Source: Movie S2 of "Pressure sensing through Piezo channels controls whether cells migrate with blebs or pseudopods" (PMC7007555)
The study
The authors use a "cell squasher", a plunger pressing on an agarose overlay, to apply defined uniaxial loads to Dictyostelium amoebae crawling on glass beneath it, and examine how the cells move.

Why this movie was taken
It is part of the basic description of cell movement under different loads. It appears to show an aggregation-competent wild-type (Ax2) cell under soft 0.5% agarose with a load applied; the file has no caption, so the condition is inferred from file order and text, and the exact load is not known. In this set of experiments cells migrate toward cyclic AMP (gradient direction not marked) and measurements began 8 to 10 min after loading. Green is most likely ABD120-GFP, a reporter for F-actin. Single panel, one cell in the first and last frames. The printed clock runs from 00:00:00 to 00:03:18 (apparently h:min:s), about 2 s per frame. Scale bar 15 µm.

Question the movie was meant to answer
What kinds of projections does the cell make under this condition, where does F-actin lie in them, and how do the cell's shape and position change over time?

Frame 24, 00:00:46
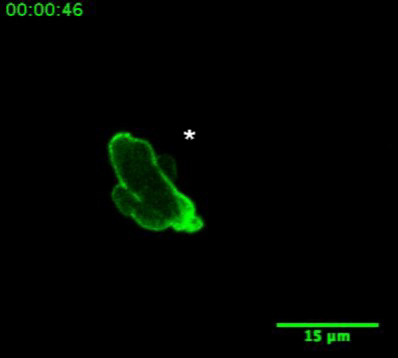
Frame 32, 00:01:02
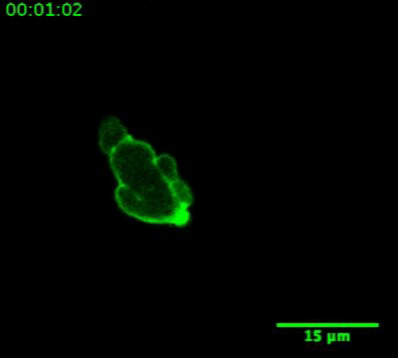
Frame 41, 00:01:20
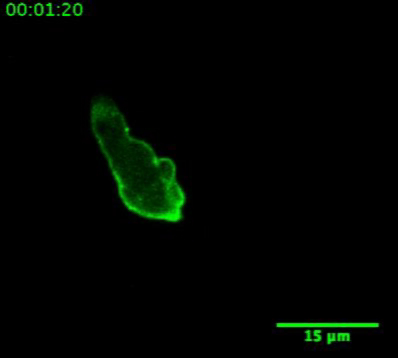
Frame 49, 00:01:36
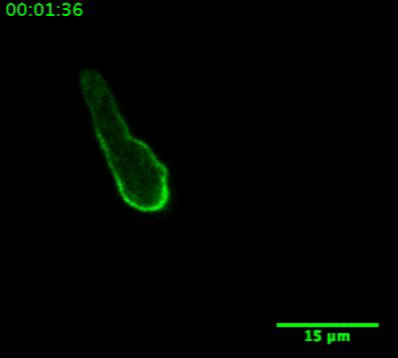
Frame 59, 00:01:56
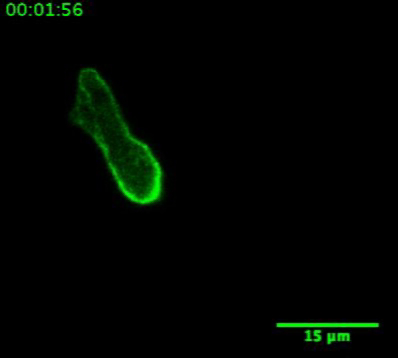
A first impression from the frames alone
The same tip alternates between F-actin-filled and F-actin-poor growth, leaving its actin behind like a scar. The tip starts as a bleb, fills with diffuse F-actin (about 1:06-1:20), then a dim lobe moves beyond that actin (1:24-1:34). The actin stays nearly in place, becomes a band or arc, and fades; an F-actin cap returns at the tip by 1:46. Classical scars come from a thin cortex, but here the left-behind material seems to be a pseudopod-like actin mass. A bleb emerging through a pseudopod tip, or slow pressure-driven flow through an actin-rich front, would be a hybrid projection rather than either standard class (inference).

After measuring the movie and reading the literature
A cell tip outruns its own actin patch
Once, in one squeezed amoeba, the front filled with actin and a dimmer lobe then moved on past that actin, which stayed behind and faded, but the image plane or brightness was unstable during those same frames, so a new kind of protrusion is not shown.

The test this finding most needs, a membrane and actin recording in 3D, cannot be made from this file, and the in-file check for stability came out against it. In the rear of the cell, every transition from frame 41 to 49, and 53 to 54, is abnormal in brightness or structure, while the neighbouring frames are quiet. Plane or illumination shifted during the key step.

An amoeba moves its edge by growing actin against the membrane (pseudopod) or by pressure peeling membrane off its actin shell (bleb), leaving a fading scar. The reader saw one tip seem to do both in turn. That is one event in one cell, in one of six movies opened.

What is seen: a bleb forms at frames 29-30 and its old cortex fades by 35. Diffuse actin fills the lobe and follows the edge through frame 41. From 41 to 47 the edge advances 3.4 um while the actin peak advances 0.7 um; the tip dims, the band narrows and is gone by 49-50, and a new cap builds by 53. The band fades over about as many frames as the scar of an author-marked bleb.

What speaks against it: the narrowing to an arc falls at the most abnormal frame; the band's trailing edge moves forward 1.6 um; the cytosol reference jumps, exaggerating the low tip ratios at frames 45-46. In the unloaded control a dim rim ahead of the actin is normal, equally dim relative to its band, and the brightest actin briefly pauses there too, with a gap up to 3.3 um. Here the gap reaches 4.8 um, but search limits differed. The lobe grows at 0.33-0.90 um per frame, against 1.45 um for a marked tip bleb, and the authors put no star on it. The full sequence was seen in none of five other movies, most only sampled.

What is untested: pressure, detachment and the kind of actin network. My preferred account, a slow bleb-like advance out of an actin-filled tip, stands at about 0.4, close to a plane shift (0.32) and ordinary pseudopod turnover (0.25).

The paper's caption says this cell, at 100 Pa, mixes blebs and pseudopods, and gives a frame rate four times that of the printed clock. Figs 1 and 3 show the two classes; Fig. 2 and the SI figure images were not opened. Cooperation of the two modes, with blebs beside pseudopods, is in print. What remains possibly new is one tip-on-tip transition, of modest interest.

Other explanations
(a) Plane shift through a wedge-shaped tip, actin at the true edge out of plane, about 0.32. For: instability at 42-49 and 54; rear shape switch; narrowing to an arc at the worst frame; in sm01 the actin peak also lies a median 2.2 um (IQR 1.6-2.5) behind the tip, and its lead-to-band ratio is as low as here (median 0.60, minimum 0.28, against 0.64 and 0.27). Against: edge advance remains after stability returns; the lobe is dim in both brighter (45-46) and darker (47-48) frames. (b) Ordinary pseudopod turnover, an ageing network pausing while sparse new actin pushes on, about 0.25. For: slow growth, no star, caption says the cell uses pseudopods, brief partial pause in unloaded sm01. Against: in sm01 the band otherwise travels with the edge and the gap stays at or below 3.3 um. (c) Gain or compression alone, about 0.03: positions do not depend on gain.

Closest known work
Nearest opened: PMC7007555 (source, passages read): both modes in one loaded cell, with lingering scars. Next, PMC5532237 (passages read): pseudopods and blebs cooperate, blebs forming on the flanks of pseudopods (reporting Tyson 2014, not read). PMC5051935 (passages read): mixed blebs and pseudopods in confinement, scored by scar or edge actin. PMC5800805 (passages read): mixture of modes; actin fills blebs after they form. PMC13064307 (passages read): coronin-null mutants extend F-actin-rich rounded protrusions, distinct from blebs. PMC3998804 was tried from memory and is not in the open collection. Left as possibly new: only that a dim lobe left from the tip itself past a diffuse actin mass, once.

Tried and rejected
Cap return as a brightness artefact: rejected, refilled by 53, before the step at 54. Global dimming alone: rejected, positions are unaffected. Dim rim as load-specific: rejected, present unloaded in sm01. My earlier statement that the sm01 band never stalls: withdrawn. Direct comparison of largest gaps is loose: the sm01 search stopped at 3.7-3.9 um and the S2 per-frame search at 4.6 um. S2 radial gaps are also 4.0-4.6 um at frames 31-33, when the peak is simply the first bleb's old cortex. Absolute speeds: unusable, path speed is 4.2 or 17.0 um/min depending on clock or caption. The peak speed fitted for frames 47-50 is a switch of maxima, not motion.

